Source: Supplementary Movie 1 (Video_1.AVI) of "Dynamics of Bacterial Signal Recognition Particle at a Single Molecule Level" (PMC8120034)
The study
The authors image and track the signal recognition particle (SRP) protein Ffh, its receptor FtsY and ribosomes in live Shewanella putrefaciens CN-32, to study how they move and where they are during membrane protein insertion.

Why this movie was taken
It is an example of the raw material for single-molecule tracking. Exponentially growing, untreated cells on an agarose pad express Ffh fused to the yellow fluorescent protein mVenus from the native gene locus, as the only Ffh. A 514 nm laser bleaches most molecules, so that the remaining and newly made ones can be followed singly. The first frame shows the cells in bright field (here with yellow signal overlaid, presumably mVenus); the following frames are processed YFP fluorescence, shown in yellow on black. Single panel. Stream acquisition at 16 ms per frame, played at 50 frames per second (almost real time). The file has 800 frames but only about 232 distinct ones, so the exact real duration is unsure. A white scale bar is drawn; its length is not stated.

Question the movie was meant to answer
Can single Ffh-mVenus molecules be seen in live cells, and where and how do they move over time?

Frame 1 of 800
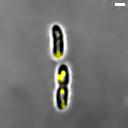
These are live *Shewanella putrefaciens* rods, whose inner membrane grows by steady insertion of newly made proteins. Ffh, bound to a small RNA, forms the signal recognition particle (SRP). From other work in bacteria, SRP scans ribosomes, holds on when a hydrophobic signal emerges, and docks with its receptor FtsY at the membrane. The ribosome passes to the SecYEG translocon, GTP hydrolysis separates SRP from FtsY, and Ffh is free for another round. Because every Ffh here carries mVenus, the signal reports the working pool, though only its unbleached fraction. The experiment asks how single molecules divide their time between fast free diffusion and slower states, probably ribosome-bound or membrane-docked.

The cells look intact and growing: one rod lies alone, while the pair below it is deeply constricted, so a mother cell is finishing division. Ffh-mVenus is patchy, at one pole of the single rod, in a strong irregular patch reaching one flank of the upper daughter, and near the constriction and more weakly toward the far pole of the lower daughter. These patches could be a few slow molecules or several overlapping ones; one frame cannot separate them, or show membrane binding. The pale cell centres are probably bright-field contrast rather than Ffh.

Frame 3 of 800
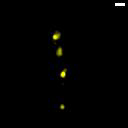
The fluorescent Ffh has redistributed within all three cells, as expected if SRP keeps swapping between searching the cytoplasm and holding on to partners. In the single rod, Ffh-mVenus now lies in a bright spot with a dimmer shoulder toward the formerly unlabelled pole, and in a fainter, elongated patch near the other pole, slightly inward of the earlier cap. In the upper daughter the broad patch has given way to a compact spot with a short tail. The lower daughter has lost its signal near the constriction but has a spot at its far pole.

The compact spots are probably slow Ffh, bound to ribosomes or docked at the membrane; the stretched ones could be molecules moving during the exposure, or two overlapping. Loss near the constriction could be bleaching, blinking or diffusion. Because the first image may not directly precede the fluorescence stream, I would not link these spots into tracks yet.

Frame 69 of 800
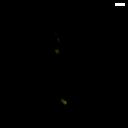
Ffh at first gathers at a few lasting places, and the visible pool then swings up and down rather than fading steadily. Ffh-mVenus returns again and again at the outer pole of the single rod, near the middle of the upper daughter and in the lower daughter just past the division site, each time within about one spot width through many early samples. Slow Ffh, probably ribosome-bound or membrane-docked, would do this, although successive molecules using the same place would look alike. Other spots come and go at shifting positions, as expected of searching Ffh.

The few dim spots now are a momentary low point: two bright spots in the rod and one in the lower daughter were present in the sample just before. The average signal has also fallen since the start, as expected when the laser bleaches mVenus faster than the cells replace it, so the cells have not lost SRP; part of it has gone dark. The stretched signal in the lower daughter could be Ffh moving during exposure, or neighbours overlapping. The upper daughter has no detectable spot now.

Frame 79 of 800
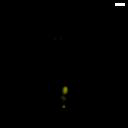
Ffh now stays at one place in the dividing pair while it comes and goes elsewhere. Just on the lower daughter's side of the division site, Ffh-mVenus is seen in every sample of this interval at nearly the same position, faint at first, then compact, and now brighter and stretched along the cell axis. SRP held on a ribosome or docked at the membrane would stay put like this; the final stretching may be another Ffh joining it, or several molecules using the same region in turn.

In the rest of the lower daughter, Ffh spots flare, disappear and return at different positions, so they cannot be linked securely into tracks. Freely diffusing Ffh probably spreads its light too thinly to see, then shows as a spot when it pauses. mVenus blinking and movement through focus could look the same; new synthesis is unlikely at this speed, because mVenus needs minutes to mature. The single rod briefly shows two dim spots and then loses its clear signal, and the upper daughter is almost dark.

The rebound beside the division site supports the view that part of the recent thinning was short-term fluctuation.

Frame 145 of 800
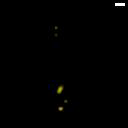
Ffh pauses here for longer stretches, at one place after another. The single rod, dark at first, shows a bright, compact Ffh-mVenus signal near its outer pole that stays visible for about a dozen samples while drifting inward by about a fifth of the rod's length. A second bright spot accompanies it part of the time, so at least two molecules are fluorescent. Bright Ffh then rests near the end facing the pair, later shows farther out, and two bright spots coexist again before only two faint ones remain toward the outer pole. SRP on a slowly moving ribosome or receptor complex could make the gradual drift; the larger jumps fit free diffusion between pauses, or different molecules.

In the upper daughter, Ffh recurs close to the division site through many samples, and then both daughters become dim. Several Ffh signals next crowd the upper daughter and the division site and disperse within a few samples. Such a short-lived cluster is probably chance overlap rather than a stable assembly. An elongated signal remains near the division site, and two spots lie in the lower daughter, the brighter one held near its far pole for the last few samples.

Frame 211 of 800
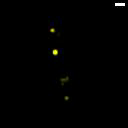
Ffh holds still in all three cells here, while other molecules move more widely. In the lower daughter, Ffh-mVenus near the far pole keeps its position for a few samples and fades. The half closer to the division site is then occupied for much of the interval: its spot brightens, splits into two lobes and ends as a single dim spot. Ribosome binding or membrane docking would hold SRP like this, though molecules replacing one another would look similar.

The single rod has slow phases too. Bright Ffh stays near mid-cell for about nine successive samples, while another recurs toward the end facing the pair. Both regions are used again later, and four spots are separate at one moment, so about four molecules must be fluorescent there. Between these stays the pattern is rearranged, with spots appearing in both halves, as expected of released and searching Ffh.

The upper daughter is mostly dark until a bright, compact Ffh appears near its pole facing the rod and keeps almost the same position for four samples, which fits SRP that has just been captured. It is dark now, and only faint, irregular signal remains nearer the division site, probably moving or overlapping Ffh. All three cells dim together once, so part of the fluctuation may be focus or processing.

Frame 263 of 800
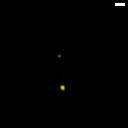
Ffh in the upper daughter gives one of the clearest slow phases so far. The bright Ffh-mVenus near its pole facing the single rod, dark a moment ago, returns to within about one spot width of its earlier place, then stays almost fixed for five successive samples before vanishing. One SRP held on a ribosome or at the membrane while its mVenus blinked would do this, as would a second molecule using the same site. A second compact spot joins it in the last of those samples; afterwards the cell shows only brief signals.

In the single rod, Ffh near the outer pole is confined for about as long and dims before it disappears, while the brightest spot, toward the pair, goes sooner. Four weaker spots then lie along the rod. It nearly empties, regains bright Ffh toward its outer pole for two samples, and ends with one dim spot nearer the pair.

The lower daughter lights up while the other cells are nearly dark, and later does the reverse, so binding, diffusion and blinking of individual molecules explain this better than a shared change in focus. Its earlier steady site recurs with shifts and gaps, which favours successive molecules. The bright Ffh now on its side of the division site was already there, dimmer, in the previous sample.

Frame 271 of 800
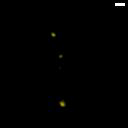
Slow Ffh now seems to show itself by returning to the same places after short dark gaps. The bright Ffh-mVenus near the division site is gone in the very next sample, so its visible stay there was brief: it may have unbound and diffused, blinked or bleached. In the single rod, the dim spot nearer the pair persists a little longer, disappears, then returns at almost the same position. In the lower daughter, a weak spot appears toward the far pole, almost vanishes, and comes back bright in the same place.

One SRP held on a ribosome or at the membrane while its mVenus blinks would do this, and so would successive molecules using a favoured site. However, all three cells go nearly dark together before signal returns in the rod and lower daughter, so focus or processing may contribute to these gaps.

The single rod also gains bright Ffh near its outer pole, leaving at least two molecules fluorescent there.

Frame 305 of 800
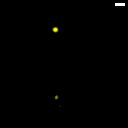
Another clear case of slow Ffh is in the lower daughter, toward its far pole. After a small shift, Ffh-mVenus brightens and then stays compact at essentially the same position for about eight successive samples, as expected for SRP held by a ribosome or docked at the membrane. It then disappears, and a very faint spot returns at that place only later, while a brighter one appears closer to the division site. The rod dims in the same sample that this spot is lost, but is bright again in the next, while the held spot stays away; a shared loss of focus could therefore explain at most the first moment of the gap. Unbinding, blinking or replacement by another Ffh remain possible.

Ffh in the single rod is more mobile. A dim spot in its outer half becomes a bright one with a shoulder, then a chain of about three lobes, then one compact spot that shifts gradually toward the outer pole. Several molecules probably spread out and overlapped there, though one moving during the exposure could contribute. The half nearer the pair has gone dark, so its earlier recurrent signal did not last.

The upper daughter shows a single weak spot early on and, later, a weak one close to the division site for about three samples.

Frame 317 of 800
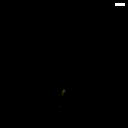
Ffh now looks held or repeatedly recruited at a few places, one in each daughter or rod half rather than scattered. In the single rod, Ffh-mVenus nearly vanishes, then returns dim and then bright at essentially its earlier position in the outer half, before going dark. My description of that rod's Ffh as mobile therefore misses a slower phase.

The upper daughter gains a compact spot that brightens, disappears and returns almost in place. Near the division site, Ffh appears, drops out and recurs, becoming stretched and ending as the main faint signal left. In the lower daughter, Ffh shows toward the far pole, then farther inward, which suggests a moving molecule or a replacement.

The sites go dark at different moments, so shared focus loss cannot explain it all. One ribosome-bound or membrane-docked SRP with blinking mVenus would fit, as would successive molecules reusing a site. The near-dark ending does not show that SRP has left.

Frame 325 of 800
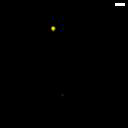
Ffh in the single rod is probably bound again after a dark phase, since slow SRP keeps its light in one place. The rod held no visible spot, then Ffh-mVenus appears as a compact spot in its outer half, within about one spot width of its earlier site, and brightens over three successive samples while staying almost in place. An SRP arriving at a ribosome or docking site would do this, as would an already bound one whose mVenus recovers from blinking. The brightening could be a better focus or a second molecule. Three samples support slow Ffh but do not measure its dwell time.

In the pair, the stretched signal near the division site vanishes and all cells go dark for a moment. Very faint signals then show in the lower daughter, first toward its far pole and then, twice, near its middle. They are close to the detection limit, so one mobile Ffh or different molecules lighting up in turn are equally likely. The upper daughter stays dark.

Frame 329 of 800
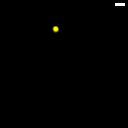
Ffh in the single rod remains confined, as expected of SRP bound to a ribosome or docked at the membrane, though it is not rigidly fixed. The Ffh-mVenus spot in the outer half dims as it shifts by part of its own width, mostly across the cell. It then brightens strongly at almost the new position, compact and without its earlier taper. A translating ribosome or a receptor complex diffusing in the membrane could carry bound SRP over such a short step, but a neighbouring Ffh replacing the first would look the same. The brightening could be mVenus recovering from blinking, better focus or a second molecule. The bright state may be only one independent image, so its dwell time stays unknown.

In the pair, the faint signal near the middle of the lower daughter vanishes. An even fainter one shows in the upper daughter, close to the division site, then goes dark. It is too weak to count as Ffh crossing the constriction.

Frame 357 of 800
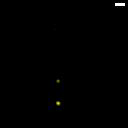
Ffh in the single rod stays confined through many samples before going dark, which strengthens the case that it is held on a ribosome or at the membrane. The Ffh-mVenus signal dims, disappears while all three cells are dark together, and then returns to the same region for about nine successive samples, wandering within about one spot width in the outer half, before almost vanishing. Bound SRP carried by a slowly moving ribosome or receptor complex would do this, with blinking or changing focus altering its brightness, but replacement by neighbouring molecules is not excluded. A stretched signal nearer the pair briefly accompanies it, probably a second, more mobile Ffh.

In the upper daughter, bright, compact Ffh keeps its place for two samples, disappears with the shared dark gap, and returns dimmer about one spot width closer to the division site, where it shows again as the interval ends. Another Ffh arrives toward the lower daughter's far pole and brightens almost in place, in a region used earlier. These two are bright as the rod goes dark, so a shared loss of focus is unlikely for this last disappearance, though it may explain the earlier gap.

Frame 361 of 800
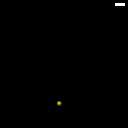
Ffh toward the far pole of the lower daughter probably stays bound through a short dark gap. Its bright Ffh-mVenus spot vanishes for one sample, then returns almost as bright and just as compact, displaced by less than a third of its width. An SRP held on a ribosome or docked at the membrane, with its mVenus blinking, fits this near-exact return better than a molecule that left and came back, although a second Ffh using the same site would look alike. The last two frames look identical and may repeat one image, so they do not lengthen its dwell time.

In the upper daughter, Ffh on one flank near the division site holds its position while dimming and stretching slightly, then disappears. Unbinding, blinking or bleaching could each end such a visit. The single rod shows one faint spot, closer to the pair than its earlier confined site, seen only while the far-pole spot is dark. This brief signal is probably a different, more mobile Ffh.

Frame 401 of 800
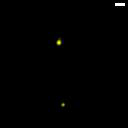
Two Ffh sites in the dividing pair now look held for much of the interval, one toward the far pole of the lower daughter and one on a flank of the upper daughter beside the division site. The far-pole Ffh-mVenus shows in runs of four to five samples with dark gaps between them, and wanders by little more than one spot width. The upper-daughter Ffh appears bright and fades over four samples, goes dark, and then returns almost in place and hardly moves for seven successive samples. SRP held on ribosomes or docked at the membrane, with mVenus blinking, would do both, though molecules replacing one another would look alike. The two sites are lit together in several samples, so at least two molecules are fluorescent in the pair.

In the single rod, bright Ffh shows near mid-cell, goes and returns there. A dimmer signal then stays near the outer pole through most of eight samples, with a second spot beside it toward the end. Bright Ffh is now back at the mid-cell place, with a faint tail. Its return to a used position suggests a site visited repeatedly, or one held Ffh whose mVenus blinks, more than a single long jump from the pole.

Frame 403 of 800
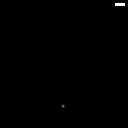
Ffh in the lower daughter still looks confined, while the bright Ffh in the single rod has ended its visible stay. The lower daughter's Ffh-mVenus stays compact toward the far pole, dimming and shifting about a third of its width further that way. SRP held on a ribosome or docked at the membrane could make so small a step, though at this low brightness position is less certain and a neighbouring molecule could have replaced it.

In the rod, the bright spot nearer the pair disappears without even a faint trace, so the molecule probably either stopped emitting, by bleaching or blinking, or unbound and diffused fast enough to fall below the processing threshold. Its stay was therefore short, and its faint tail cannot be followed. The dimming in both cells could include a shared change in focus, but that alone would hardly erase the brighter signal while sparing the weaker one. The upper daughter and division site remain dark.

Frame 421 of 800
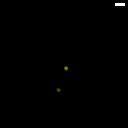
Fluorescent Ffh almost disappears from all three cells: most samples in this interval show nothing or one dim spot, the lowest level so far. Bleaching that outruns new mVenus would lower the visible pool like this, and any remaining fast-moving Ffh would be too faint to see. Because all the cells are dark together, a change in focus, laser or processing could add to it.

The Ffh-mVenus that does show recurs, faintly, on the lower daughter's side of the division site. It appears in several separate samples within about one spot width, and is brightest now, slightly tapered. Held SRP with blinking mVenus, or successive molecules using one site, could do this. The Ffh toward that daughter's far pole is gone, so its confined phase has ended by unbinding, bleaching or blinking, and nothing links it to the spot near the division site.

A brighter, round Ffh spot has just appeared in the upper daughter, on one flank near the pole facing the single rod, if the cells keep the outlines seen at the start. Its compactness suggests an Ffh that barely moved during the exposure, probably bound. Its dwell time cannot be judged yet.

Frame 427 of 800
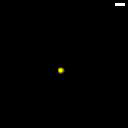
Ffh in the upper daughter has come up on the flank opposite the one last occupied, a shift too large for the small jitter seen at confined sites. The earlier rounded spot, near the pole facing the single rod, is gone in the next sample, when only very faint signals show in the rod and the lower daughter. A faint Ffh-mVenus streak then shows near the opposite flank, and a bright, compact spot now sits there, most of the cell's width from the first. One Ffh could have crossed the cytoplasm and bound a ribosome or docked at the membrane, but a second molecule is equally likely.

A bright-field view appears in between, with the pair still joined and deeply constricted. It matches the opening view so closely that it may be the same picture shown again, so it cannot report growth or division, and it may mark a break in the stream. The flank positions are compatible with membrane docking, though projection prevents proof. Ffh near the division site in the lower daughter has gone dark, and the rod now shows none.

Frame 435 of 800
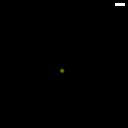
Ffh in the upper daughter stays confined near the flank where it settled, which supports the last note's reading that it is held on a ribosome or docked at the membrane. Its Ffh-mVenus drops to a faint trace, returns bright, goes dark for a sample and comes back at intermediate brightness, while its position wanders by no more than about half a spot width. A free SRP would be unlikely to return so closely each time, so blinking mVenus on one bound Ffh is the simplest account, although successive molecules recruited to the same site would look alike.

A second Ffh shows in the single rod, faint and compact, then shifts more than half its own width toward the pair, dims and disappears. It may be on a slowly moving partner, but two samples are too few to tell. It remains visible while the brighter upper-daughter signal is dark, so shared focus loss alone cannot explain that gap. The lower daughter stays dark.

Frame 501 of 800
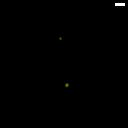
Ffh shows several long stays here, on either side of a nearly dark period. First, Ffh-mVenus beside the division site on the upper daughter's side keeps its position for most of six samples, while another Ffh stays near the lower daughter's far pole for about nine. SRP held on a ribosome or docked at the membrane would do this, and two sites lit together need at least two molecules. The flank site described last is dark.

Nearly all signal is then lost from the three cells, with brief returns at the far pole. Bleaching of the visible pool is the likeliest reason, though a shared change in focus or processing could add to it.

Bright Ffh next appears in the outer half of the single rod and stays through six samples, wandering by about one spot width; two dimmer spots lie nearer the pair as this stay ends. Overlapping it in time, Ffh farther inside the upper daughter stays within about half a spot width for seven successive samples, one of the clearest slow phases in the movie so far. A dim Ffh is now back beside the division site, about one spot width from the earlier stay there, and another dim one lies near the middle of the rod. Each could be the earlier molecule or a new one.

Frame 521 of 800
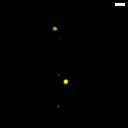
Ffh in the single rod has another slow phase in its outer half. Its Ffh-mVenus signal is bright and at first elongated, probably two overlapping molecules or one moving during exposure, then becomes compact and stays nearly in place, about five samples in all. It goes dark for a few samples and returns close by. A weaker spot nearer the pair also recurs almost in place. Blinking on held SRP fits both, as would successive molecules using the same site.

In the upper daughter, Ffh near the division site dims as signal shifts inward in growing steps, then holds at a new position, vanishes and returns faintly there. One molecule may have released, diffused and rebound, but two molecules would look alike. A very bright Ffh now sits about one spot width from the abandoned site, seen in two successive samples, so its dwell time is unknown.

Faint Ffh recurs near the lower daughter's far pole. Five simultaneous spots suggest about five fluorescent molecules, more than in most recent samples, when some were probably dark or moving too fast to see.

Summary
SRP protein Ffh finds ribosomes exposing a hydrophobic signal, docks them with FtsY at the membrane, and is released to search again (known from other work). At the start, one rod and a deeply constricted dividing pair show patchy Ffh-mVenus. Spots then come and go in all three cells while the visible pool declines: total signal in the last quarter of the movie is about one seventh of that in the first, and spots per sample fall from nearly four to less than one, as expected from bleaching. Dips such as frame 69 (about 1.4 s of playback) are short fluctuations on top; longer dark spells come near frames 403–419 and 457–473. Ffh looks confined many times: in the rod's outer half (frames 87–111, 209–227, 339–355, 481–491), at the upper daughter's pole facing the rod (203–221) and farther inside it (379–391, 485–497), and toward the lower daughter's far pole (277–291, 353–401, 439–455). After frame 521 such stays continue in both daughters, usually one or two at a time; the rod is dark from about frame 601 to 703 (12.0–14.1 s), then shows one confined Ffh from 767 to the end. Playback times are not exact dwell times, because the file's real frame rate is unsure. A bright-field view at frame 425 matches the first so closely that it may be the same picture, so it cannot report growth or division.

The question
Largely yes for seeing and following spots, only partly for single molecules. Compact, separate Ffh-mVenus spots appear in live cells, mostly one to three at a time in the second half. I saw no clear single-step bleaching, so one molecule per spot remains probable rather than shown; the crowded early frames certainly contain several. Spots move in two ways. Between neighbouring samples, about 61% of spots have a spot within three quarters of a spot width in the same cell; this falls to about 25% ten samples later and about 10% after fifty, roughly the chance level. Confinement is therefore real and lasts up to about ten successive samples, roughly 0.3 s if each file frame is one 16 ms exposure. Other spots vanish or reappear far away, which fits fast diffusion but could be molecule exchange. In *E. coli*, tracked SRP RNA was about 29% in a slow, ribosome-bound state near 0.05 µm²/s and 56% in a free-SRP state near 1.7 µm²/s [PMC9499511], so a mixture of this kind is expected. Ribosome binding, membrane docking and diffusion rates here need many tracks, and the partners labelled.

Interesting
First, Ffh in the single rod favours the outer half, which holds about two thirds of its detections, and repeatedly one flank there: that place is occupied in at least five separated periods (around frames 29–45, 199–239, 303–355, 383–393 and 503–521). It could be a favoured docking or translation site. Confidence is low, because a few long-lived bright molecules could weight the count. Compare with simulated tracks and co-image FtsY or SecY.

Second, held Ffh beside the constriction changes sides: mainly in the lower daughter up to about frame 87, later mainly in the upper (363–391, 443–505, 639–711). Overall, the division region is not clearly favoured: about 31% of the pair's detections lie in the nearest 27% of its length. The changes may simply follow which few molecules are still fluorescent. Confidence in any division-site function is low. Map Ffh, ribosomes and DNA in many dividing cells.

Third, Ffh goes dark and returns almost in place (frames 357–361, 427–435), and signal returns to the rod after a long dark spell. Short-term brightness in the three cells is almost unrelated (correlations between −0.06 and 0.13), so shared focus changes do not explain most gaps. Blinking on held SRP, successive recruitment, recovery of mVenus from a long dark state, or newly matured Ffh remain possible. Confidence is moderate that most gaps are local, low about their cause. Measure blinking in fixed cells, and use a photostable dye on Ffh.

